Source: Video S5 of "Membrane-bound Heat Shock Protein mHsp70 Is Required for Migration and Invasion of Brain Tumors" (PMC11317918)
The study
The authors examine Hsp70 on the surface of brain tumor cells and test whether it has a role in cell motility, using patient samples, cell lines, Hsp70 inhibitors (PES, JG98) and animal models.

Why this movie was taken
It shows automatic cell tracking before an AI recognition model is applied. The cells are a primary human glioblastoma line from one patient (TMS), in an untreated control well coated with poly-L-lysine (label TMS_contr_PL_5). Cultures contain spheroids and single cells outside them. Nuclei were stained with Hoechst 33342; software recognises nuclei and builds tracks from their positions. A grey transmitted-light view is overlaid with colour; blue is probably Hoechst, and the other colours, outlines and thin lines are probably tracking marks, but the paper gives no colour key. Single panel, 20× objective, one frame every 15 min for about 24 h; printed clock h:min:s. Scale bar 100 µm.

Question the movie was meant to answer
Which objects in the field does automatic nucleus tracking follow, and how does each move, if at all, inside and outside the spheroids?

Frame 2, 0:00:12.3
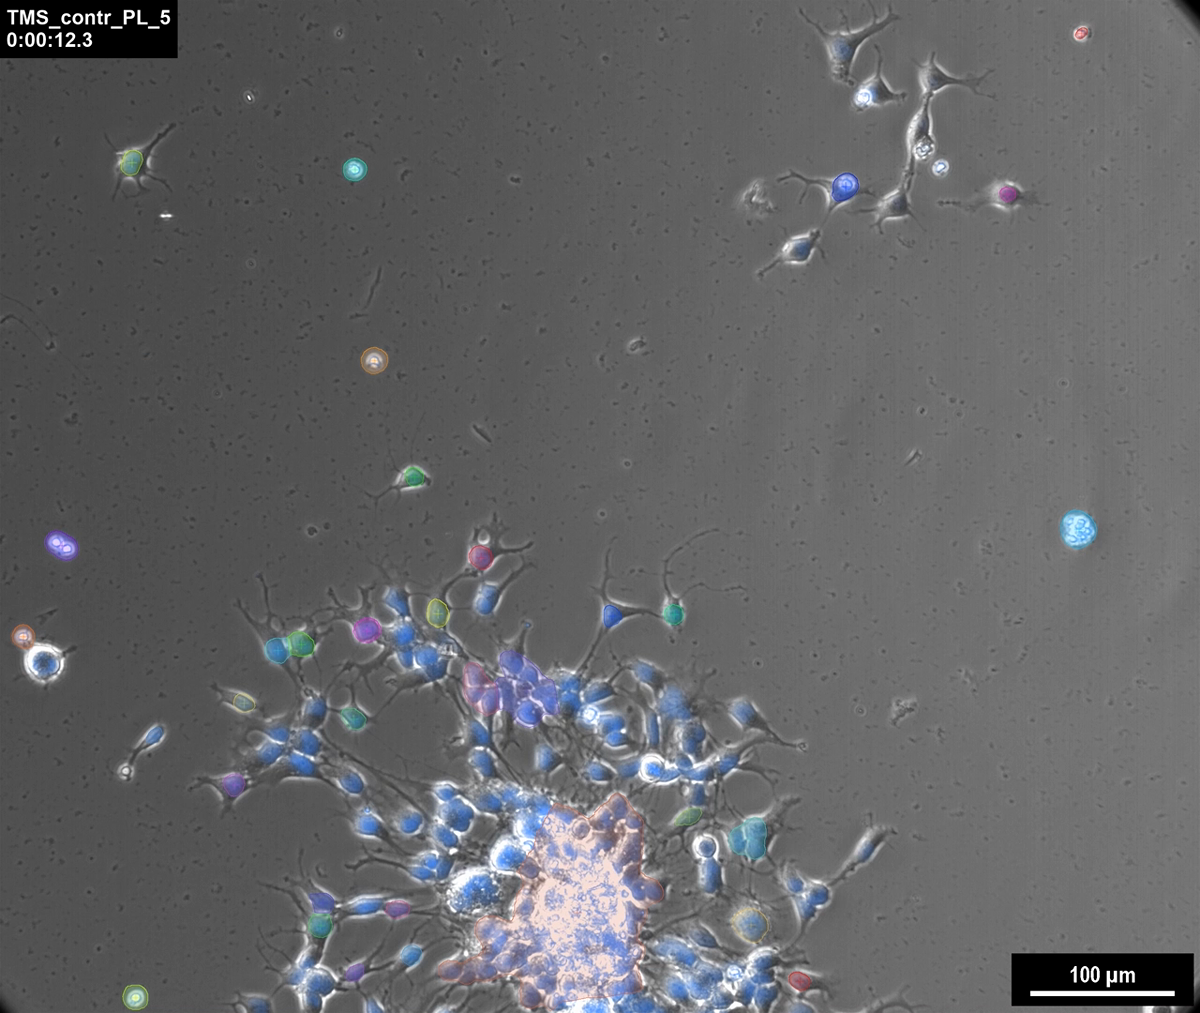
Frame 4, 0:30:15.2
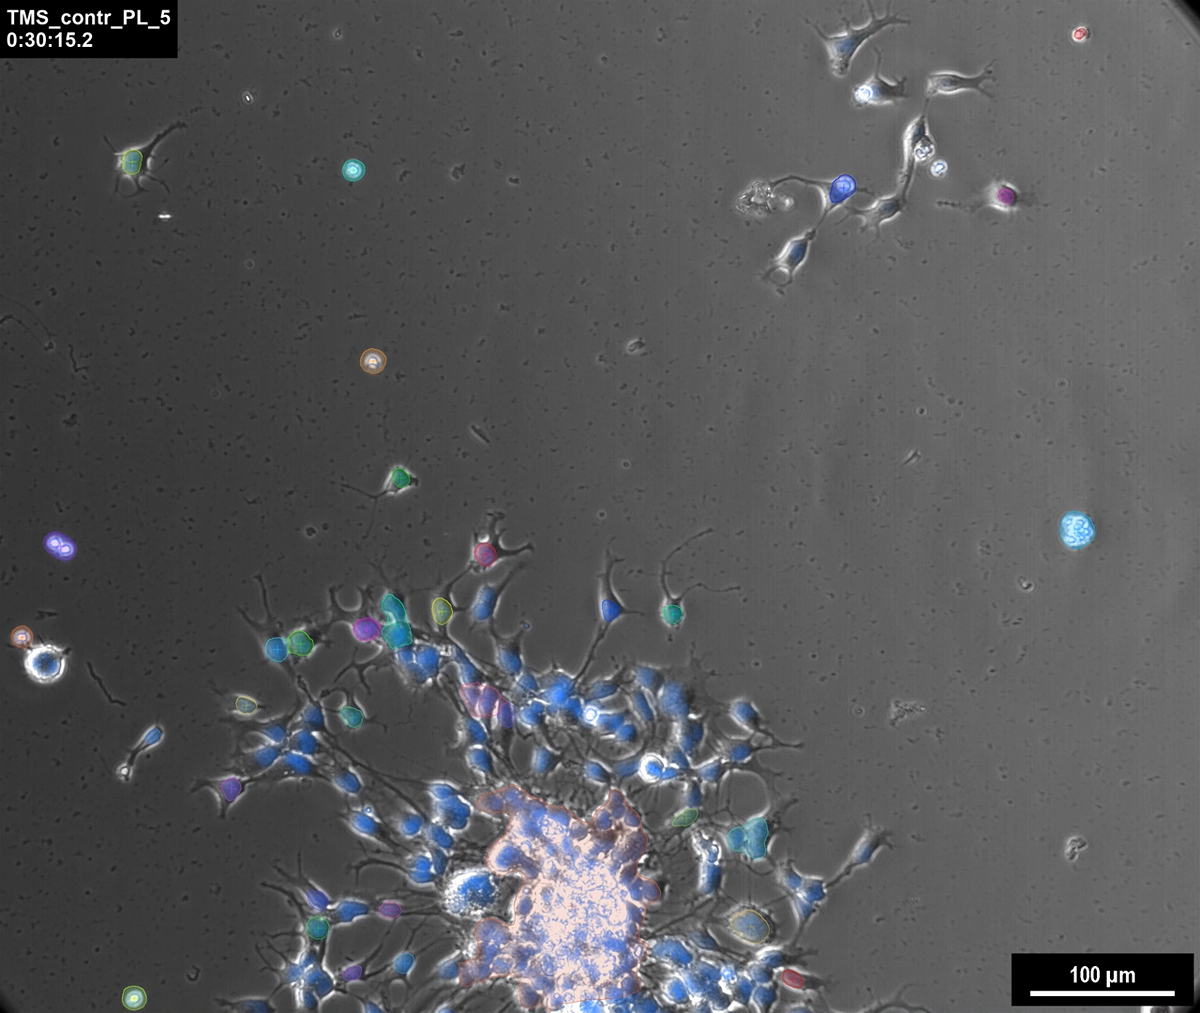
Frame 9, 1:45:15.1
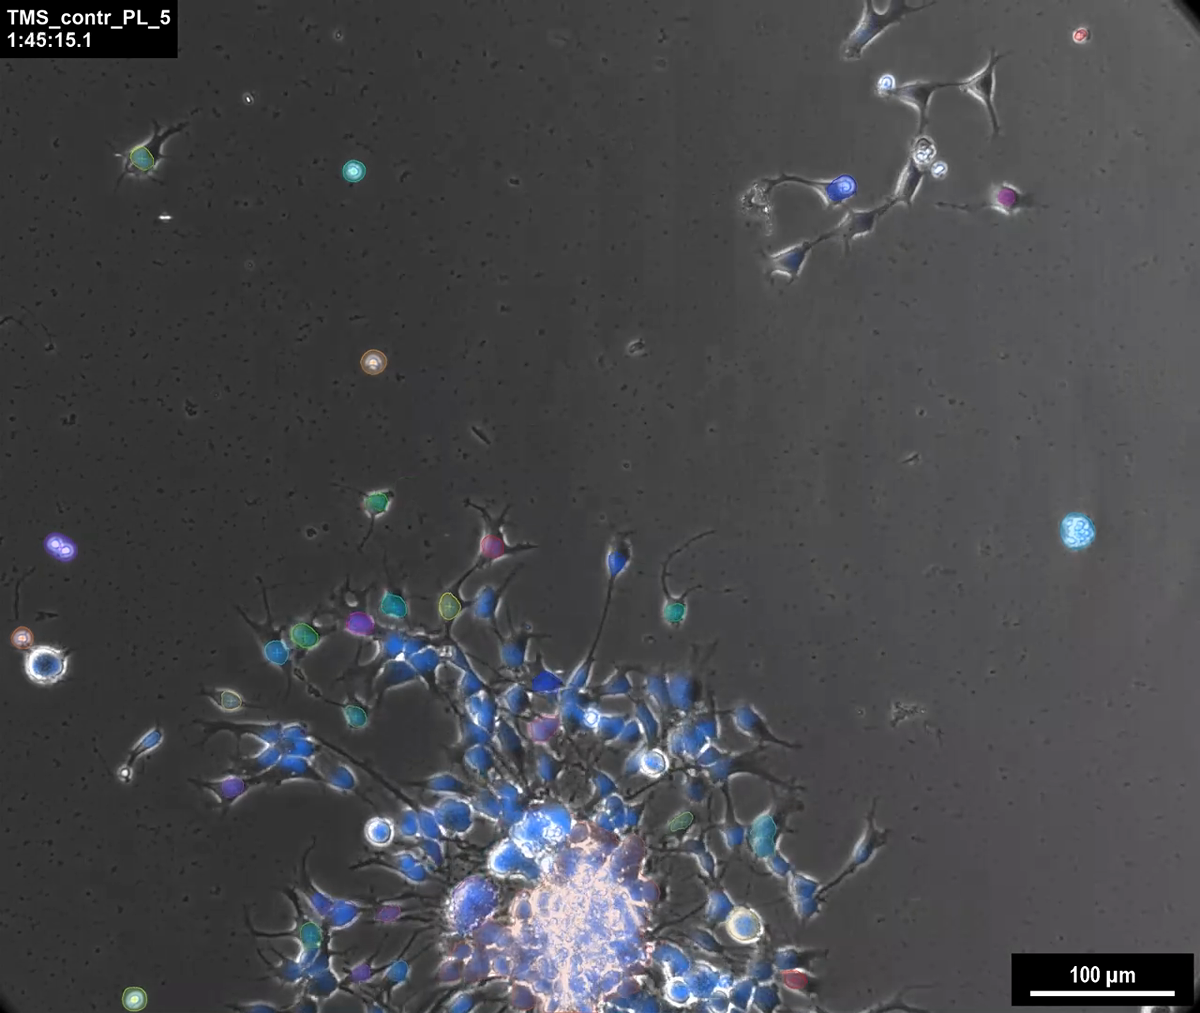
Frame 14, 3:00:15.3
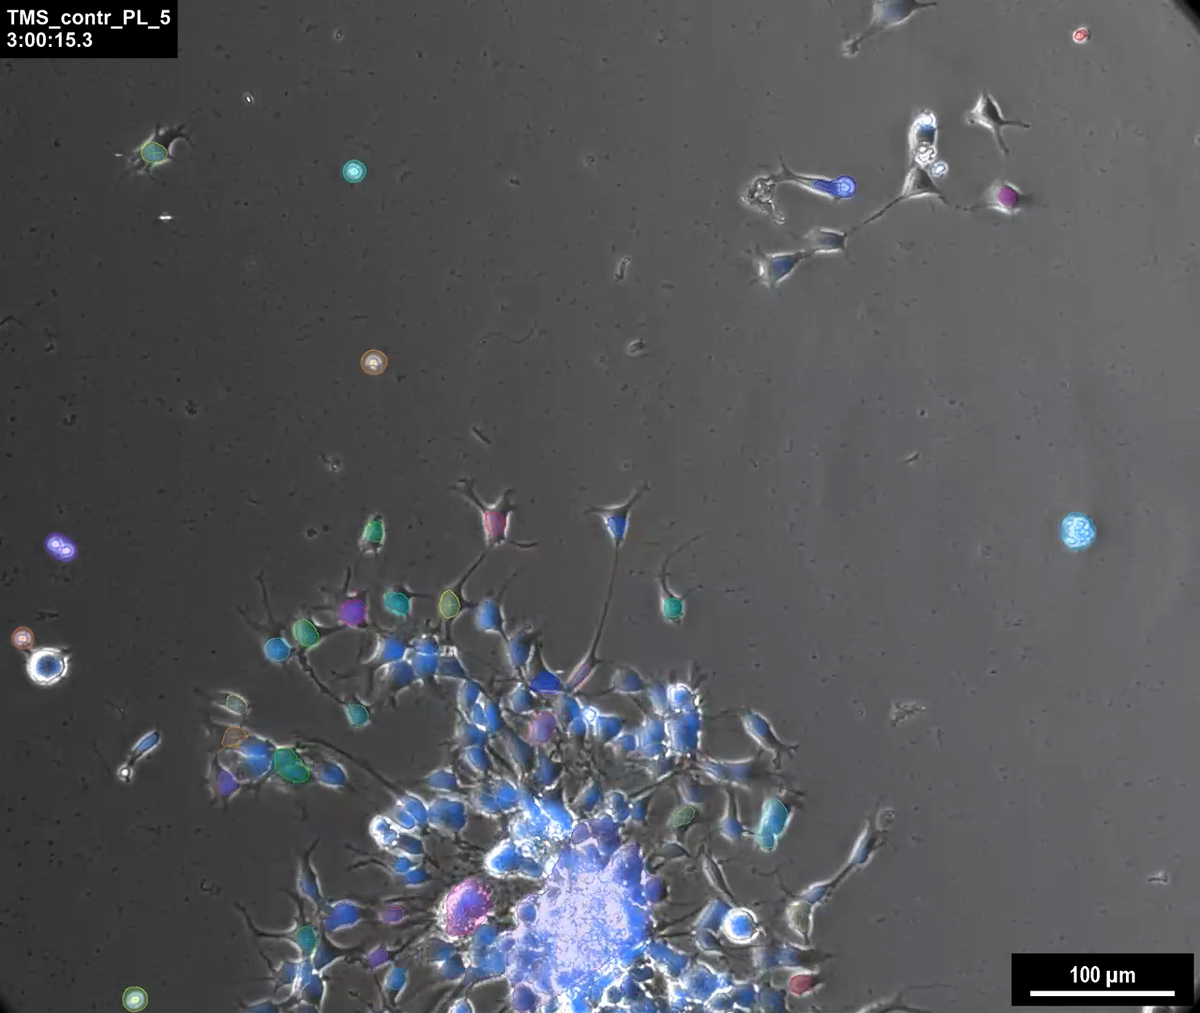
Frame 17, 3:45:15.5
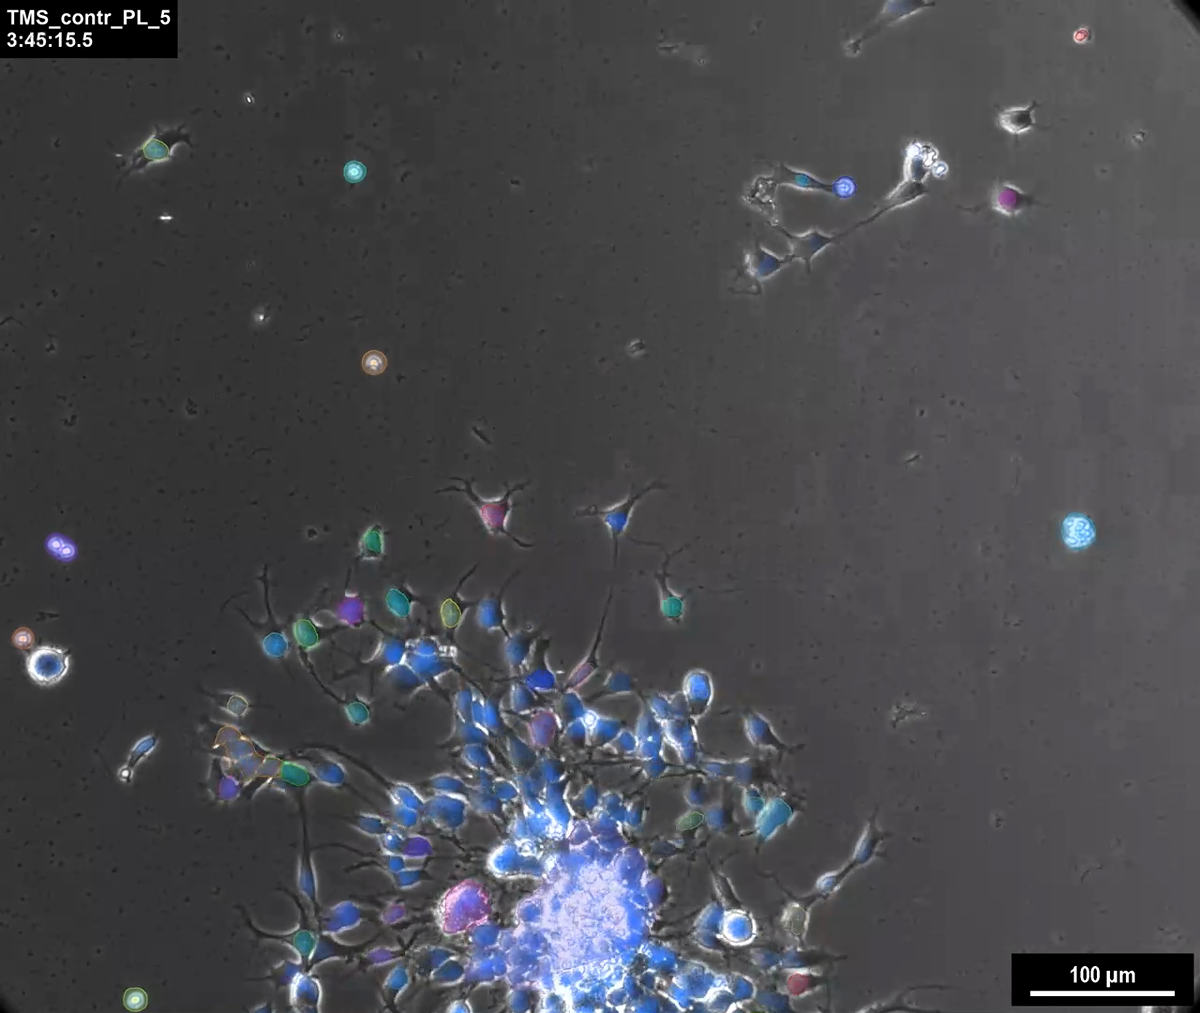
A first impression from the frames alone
Highly mobile distant cells seem weakly Hoechst-marked and escape tracking: optical effect or dye efflux?. Many cells in the distant group, and the clump that moved about 90 µm between 15:30 and 17:15, lack outlines and look almost unstained beside strongly stained halo nuclei. Phase brightness of compact cells may hide the stain. An alternative is real: Hoechst efflux through ABC transporters such as ABCG2 defines a stem-like 'side population' in several tumours. If motile cells retain less dye, Hoechst tracking would systematically undercount migration. The link to efflux is a guess.

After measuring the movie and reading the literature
Dim far-off nuclei mostly reflect uneven lighting
Tumour cells far from the spheroid look weakly stained mainly because that corner of the camera field shows the nuclear dye dimly, also in two other movies, and there is no evidence that the fast cells pump the dye out.

Do the most mobile glioblastoma cells escape nucleus tracking because they hold less Hoechst? The decisive tests, an efflux inhibitor, raw Hoechst images and a second nuclear label, cannot be run here. What can be tested is whether dimness follows the cell or its place in the field.

Early paleness is real. Blue minus red gives untinted distant nuclei 25 (n 7) against 77 (n 51) in the halo at frame 4; by frame 96 it is 68 (n 4) against 70 (n 70). Stained mobile objects in the upper right stay near 0.6 of halo brightness all day (42 detections), while equally detached ones at mid-height match or exceed it, at 1.36, 1.07 and 0.99 (41 detections).

The other two movies show the same side dim. In S6, scattered cells with no spheroid, the right reads 62 (150 detections) against 113 on the left (459), and is dimmer in 43 of 48 frames. In S4, nuclei equally far from the spheroid read 20 right against about 31 left. Cells dim as they travel right, clearly in S6 (43 tracks) and barely in S4.

Several measurements do not fit neatly. S5 and S4 maps do not correlate, and S5 with S6 only as a trend. S6 predicts a darker upper right than S5 shows, and one ring of the S5 halo is equal left and right. The agreement is therefore in direction, not size. Still, S5 upper-right cells are not dimmer than position predicts, as dye-exporting cells should be. Shading is a known hazard; optics as the cause is inferred.

The clump, a single case, moved 94 um between frames 64 and 71. It contains blue, and much of it is too phase-bright to show more. It looks like one cell carrying two bright stained bodies.

Missing outlines do not track missing dye: 51 of 72 halo objects at frame 4 lack a track colour, some vividly blue, while one distant cell is followed for about 15 hours. A duration filter may explain this.

Speed and stain: in S4 the fastest quarter is 4-8% dimmer after correction, without a separate dim group. S6 shows none, or the opposite. Efflux is known in glioma side populations and such cells invade more in head-and-neck cancer, but nothing here tests it.

The passages and Figure 6 do not discuss the issue; S11's picture could not be shown. Verdict: a real appearance, chiefly a position artefact.

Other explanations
1. Dye efflux/side population in motile cells, about 4% as main cause. For: known in C6 glioma (PMC5097359). Against: S5 upper-right nuclei are not below the S6 position prediction in any third, and mid-height distant nuclei equal or exceed halo; S4 residual intensities show no separate dim tail (1st, 5th, 50th percentile 0.51, 0.65, 1.01; 882 tracks); S6 partial rho 0.05, p 0.66, n 83. The deciding inhibitor test cannot be run.
2. Small real link of speed with lower stain: seen in S4 only, partial rho -0.10 to -0.22, fastest quartile 4-8% dimmer (n 882-1304 tracks). S6 counts against it: +0.39 in a loose analysis (n 107), 0.05 in the strict one. Chance that it is biological about 25%. DNA content, nuclear shape, crowding haze or link errors not separated.
3. Slower loading or defocus of distant nuclei: about 10% as main contributor. S4 outer nuclei are not dimmer after position correction (radius partial rho +0.21).
4. Spheroid haze brightening the halo: likely contributor (background up to 9 in S5), cannot explain S6.
5. Phase-bright masking: seen in the clump; flat chain cells are dim too, so not sufficient.

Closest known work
Nearest: PMC5472168 (opened): shading attenuates fluorescence away from the optical axis and corrupts single-cell time-lapse data. Same artefact, different samples; nothing new is left beyond noting it here. PMC6123973 (opened): live Hoechst intensity fluctuates with efflux; no motility. PMC5097359 (opened): Hoechst-low side population in C6 glioma with verapamil; no tracking. PMC2897893 (opened): side-population head-and-neck carcinoma cells are more invasive in Matrigel; nearest to 'dim means motile', sorted cells, other tumour. PMC4960591 (opened): ABCG2 in glioma stem traits; passages read do not test motility. PMC4359755 (abstract only): illumination correction.

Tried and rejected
First segmentation returned no output, rewritten. Bins with unstained debris gave zero medians, so stained cells only were used, which drops fully unstained cells and may understate dimness in both movies. The raw S6 speed-intensity correlation (+0.33; partial +0.39) vanished under stricter cuts; dim immobile debris is a likely but unproven cause. Tinted objects excluded because the fill changes hue. Frame 1 is black. S5 has too few untinted isolated cells for its own speed regression.

